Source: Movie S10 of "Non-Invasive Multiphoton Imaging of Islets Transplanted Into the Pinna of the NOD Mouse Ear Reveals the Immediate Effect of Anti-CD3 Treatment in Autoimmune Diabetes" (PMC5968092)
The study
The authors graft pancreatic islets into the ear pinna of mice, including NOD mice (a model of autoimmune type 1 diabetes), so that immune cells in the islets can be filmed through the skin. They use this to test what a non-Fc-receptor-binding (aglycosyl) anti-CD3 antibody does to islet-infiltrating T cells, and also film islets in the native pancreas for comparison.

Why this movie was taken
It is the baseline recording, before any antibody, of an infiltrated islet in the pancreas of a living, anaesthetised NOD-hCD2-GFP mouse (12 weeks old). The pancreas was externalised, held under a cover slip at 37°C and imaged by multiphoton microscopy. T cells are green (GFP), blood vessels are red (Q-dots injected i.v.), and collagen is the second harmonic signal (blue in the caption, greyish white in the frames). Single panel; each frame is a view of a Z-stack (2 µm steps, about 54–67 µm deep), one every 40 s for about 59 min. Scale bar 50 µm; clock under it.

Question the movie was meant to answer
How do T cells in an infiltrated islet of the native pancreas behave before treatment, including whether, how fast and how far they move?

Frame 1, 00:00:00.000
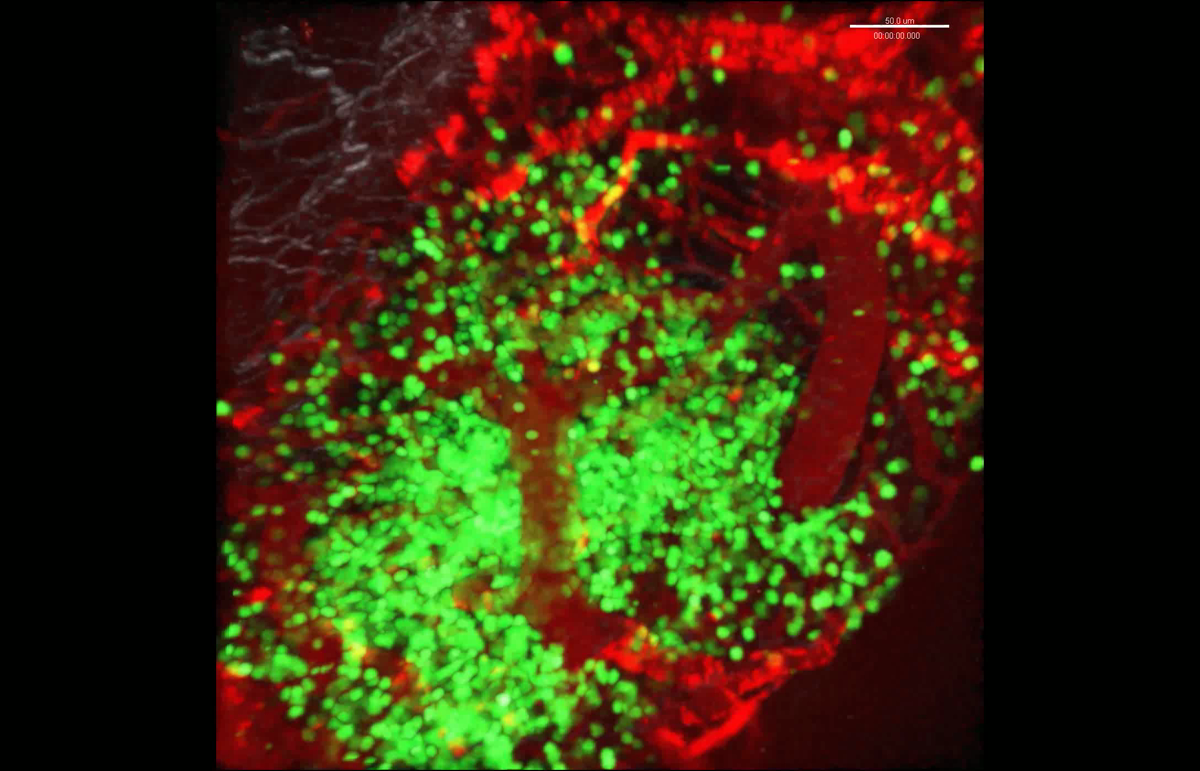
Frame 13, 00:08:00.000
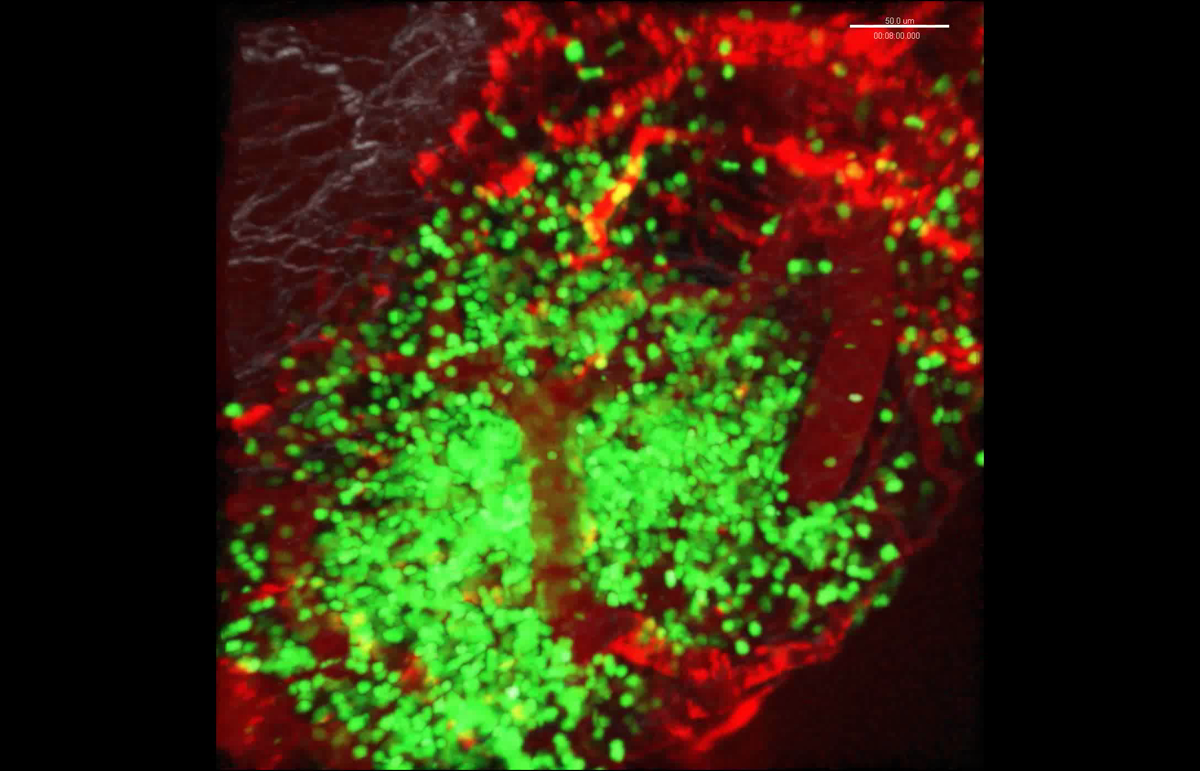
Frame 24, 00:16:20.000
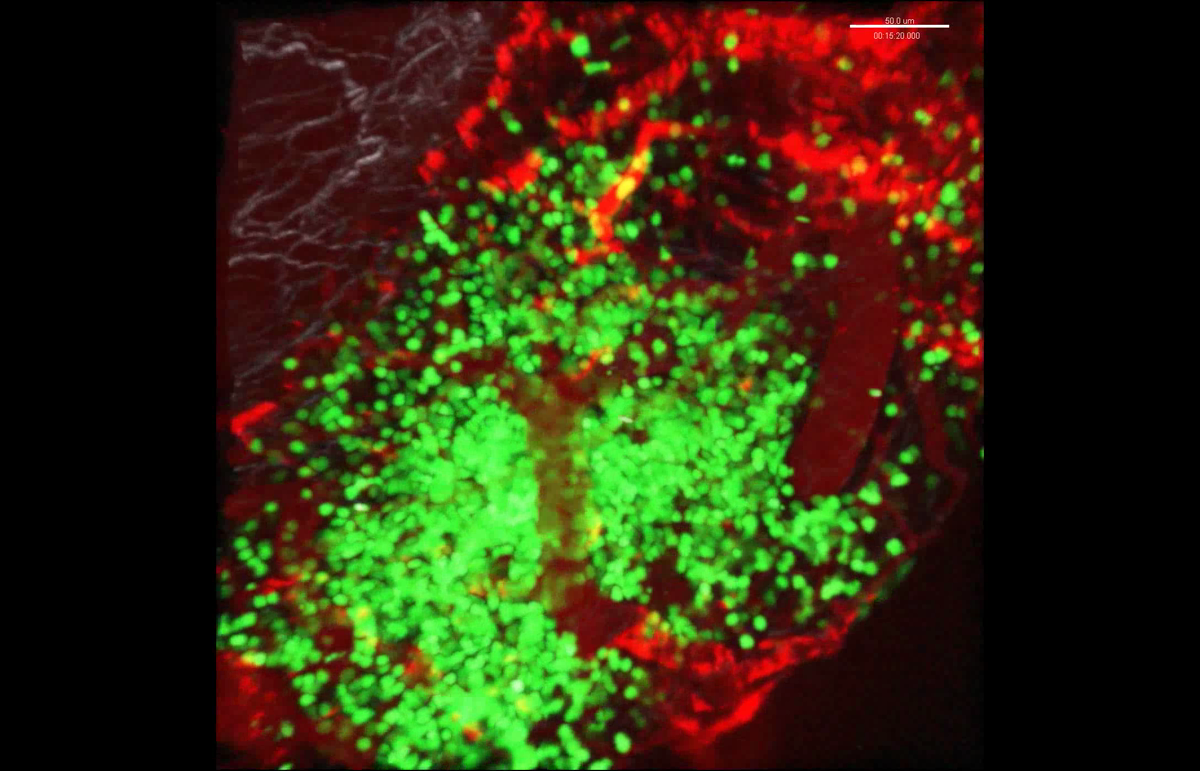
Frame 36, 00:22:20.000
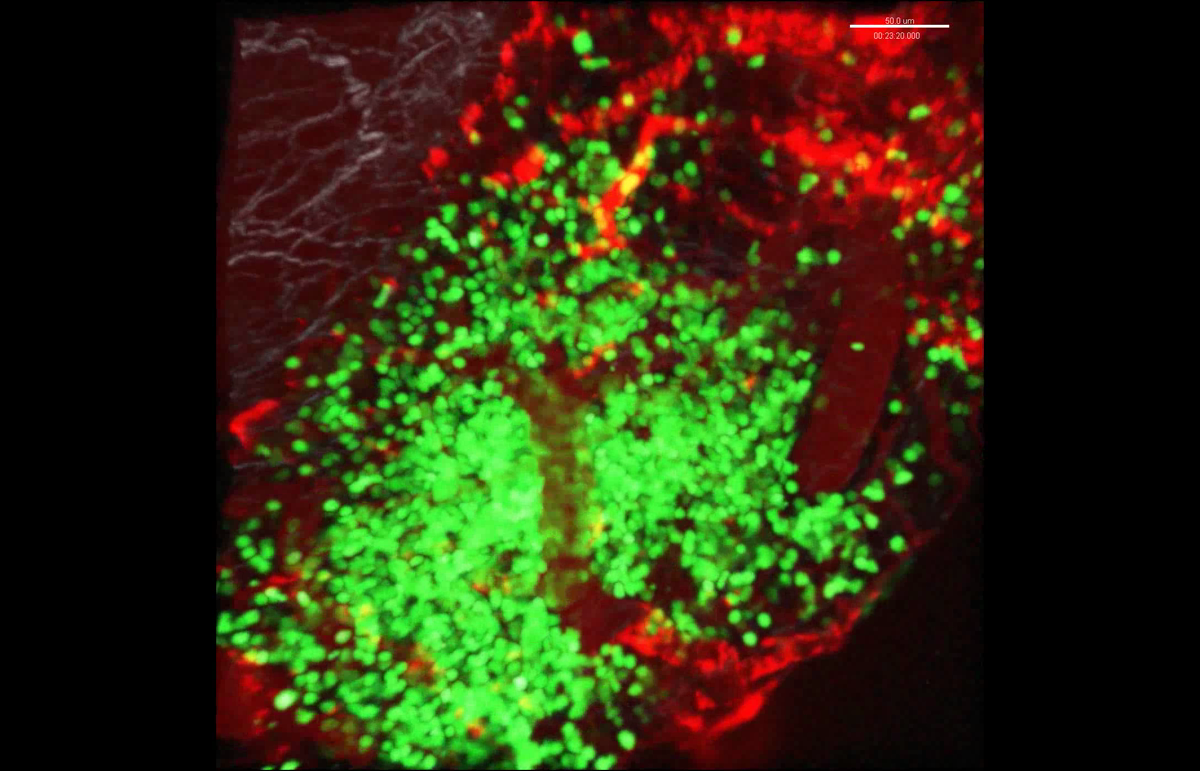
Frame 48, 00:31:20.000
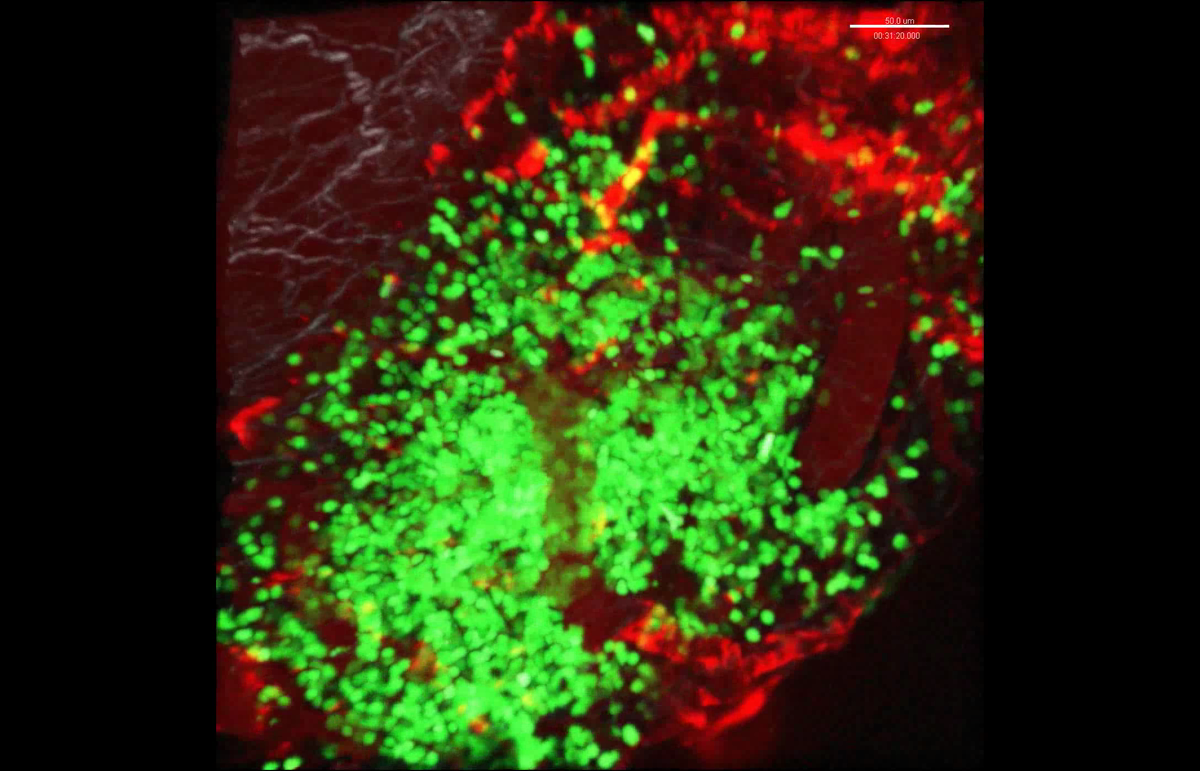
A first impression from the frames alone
An untreated infiltrate starts almost frozen and becomes more mobile during the hour, from the sparse edges inward. Frames: almost every T cell keeps its place for the first 8 minutes. From about frame 29, cap cells change shape. From about frame 56, ordinary T cells crawl near the wide vessel, and by frames 72-90 elongated cells are common in the cap and borders while the packed core changes least. Established: T cells respond to temperature, chemokines and tissue injury, and stable antigen contact restrains them. Inference: restraint is conditional, and loosely packed cells are released first. Warming after exteriorisation, surgical or laser-induced inflammation, or slow depth drift are alternatives. Any comparison before and after anti-CD3 would be confounded if the baseline is already rising.

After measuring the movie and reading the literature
Some untreated islet T cells mobilise during baseline
In one islet of one mouse, filmed for an hour as the untreated baseline, a minority of T cells gradually starts to move, and the film made after the anti-CD3 drug begins no higher than the baseline ended before climbing again, so in this one pair of films a drug effect cannot be separated from a rise already under way; what causes the rise is unknown.

What cannot be settled comes first. There is no isotype or uninjected control in the native pancreas, no tissue temperature, and no raw stack, and the only other untreated baseline that could be measured, an ear graft filmed for 29 min, did not rise. What follows is one islet in one mouse.

The baseline of this infiltrated islet is not a steady state. Early on nearly every T cell holds its place; an overlay of frames 4 min apart is almost white, while the same overlay at the end shows many moved cells. The cell area that changes in 8 min rises from 0.139 to 0.208, with positive slopes in about 27 of 35 separate patches. Patch correlation falls from 0.94 to 0.82 at middle density while red structures in cell-free patches stay correlated. Directed crawlers rise from about 1-3 to 10-13 per frame. Drift slows meanwhile and noise is flat.

Only a minority moves: median displacement hardly changes. An inward wave is not established. Crawlers are commonest at the sparse borders, but the core rises too, and the sparse patches by themselves miss significance. Release of restraint is not supported: 21 of 381 initially still cells were seen to leave, at no rising rate. Slow change of depth remains a serious rival, since only half of late cells have a static counterpart at the start and, among 212 cells kept all hour, just 57% became more mobile.

The next movie gives the finding its weight. S11, the same islet after anti-CD3, starts no higher overall than S10 ended (33 matched patches, 0.191 and 0.184, p=0.43) and climbs to 0.236. One region, the shifted right border, does start higher, and cells kept through S11 show no significant rise. Whole-hour means differ in the published direction, 0.168 and 0.200, which is the kind of pooling used in Figure 4C. A trend alone could give that; so could a slow drug effect after a partial reset. The ear experiments have an isotype arm, where isotype gave a modest rise in some, and are not judged here.

Cause is untested. The pancreas lay in saline under a cover slip in a 37 C chamber. Warming, reoxygenation, injury and laser effects are all possible; a review names most of these hazards. Two-hour recordings with isotype or no injection, temperature logged and laser dose varied, would decide.

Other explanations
(a) Slow depth drift or tilt bringing a more mobile layer into view: about 25%. For: 85% to 49% counterpart loss, sharper collagen, red loss, small within-cell rise. Against: rise present in several regions including core; red structures in cell-free patches stay correlated; 212 cells kept all hour still rise slightly.
(b) Recruitment of motile cells from vessels or exocrine tissue, independent of the preparation: about 10%. For: movers cluster at borders. Untested: origins cannot be traced in projection.
(c) First reader's release of restraint, loosest cells first: about 10%. For: sparse mover starts rise 3 to 15. Against: 21 of 381 departures with no rising rate; core rises too.
(d) Lateral drift, display or noise artefact: about 5%. Against: drift falls, noise flat; higher gain lowers the change measure.
(e) Separate question, S11 only: a real anti-CD3 effect on top of the trend is not excluded. Whole-hour means differ as published (0.168 versus 0.200); a slow drug effect after a partial reset, or a baseline that would have plateaued, would look the same.

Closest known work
Nearest: PMC4983548 (opened in passages), a review warning that surgery, immobilisation, anaesthesia, temperature regulation and laser heating disturb intravital islet imaging. Same class of cause; it gives no measured rise within a baseline. Left as new: the measured rise in this one baseline and the absence of an overall upward step at the antibody in this one pair. Also opened in passages: PMC3009738, exteriorised pancreas, 37 C recirculated buffer, slower cells at a damaged islet; PMC6365440, NOD islets in 30 min segments up to 2 h through a heated suction window; PMC5778106, 37 C superfusion, T cells slow inside islets and faster outside, a spatial parallel; PMC6423744, oxygen breathing rapidly remobilises stalled tumour-core T cells, a mechanism lead in another tissue. None reported a within-session rise in the passages read. Six searches, titles and abstracts of open-access papers only.

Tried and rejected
Full-resolution patch correlation gave no output, rerun at half size. cv2 absent. Median displacement is a poor witness: the change is in the upper tail. Stationary-then-departing tracks did not support rising release and contained identity swaps. First and last bins of mover counts are inflated (one neighbour frame only) and are not relied on. The gain test compared unregistered frames; only its direction is used. The linking limit (about 5 um per 40 s) under-counts fast cells in a check. S5/S6 rejected for overlays. S8 was measured with one crop and another threshold, without a positive control in that movie, so its flatness is weak evidence. The common slope for S10 and S11 was assumed, not tested.

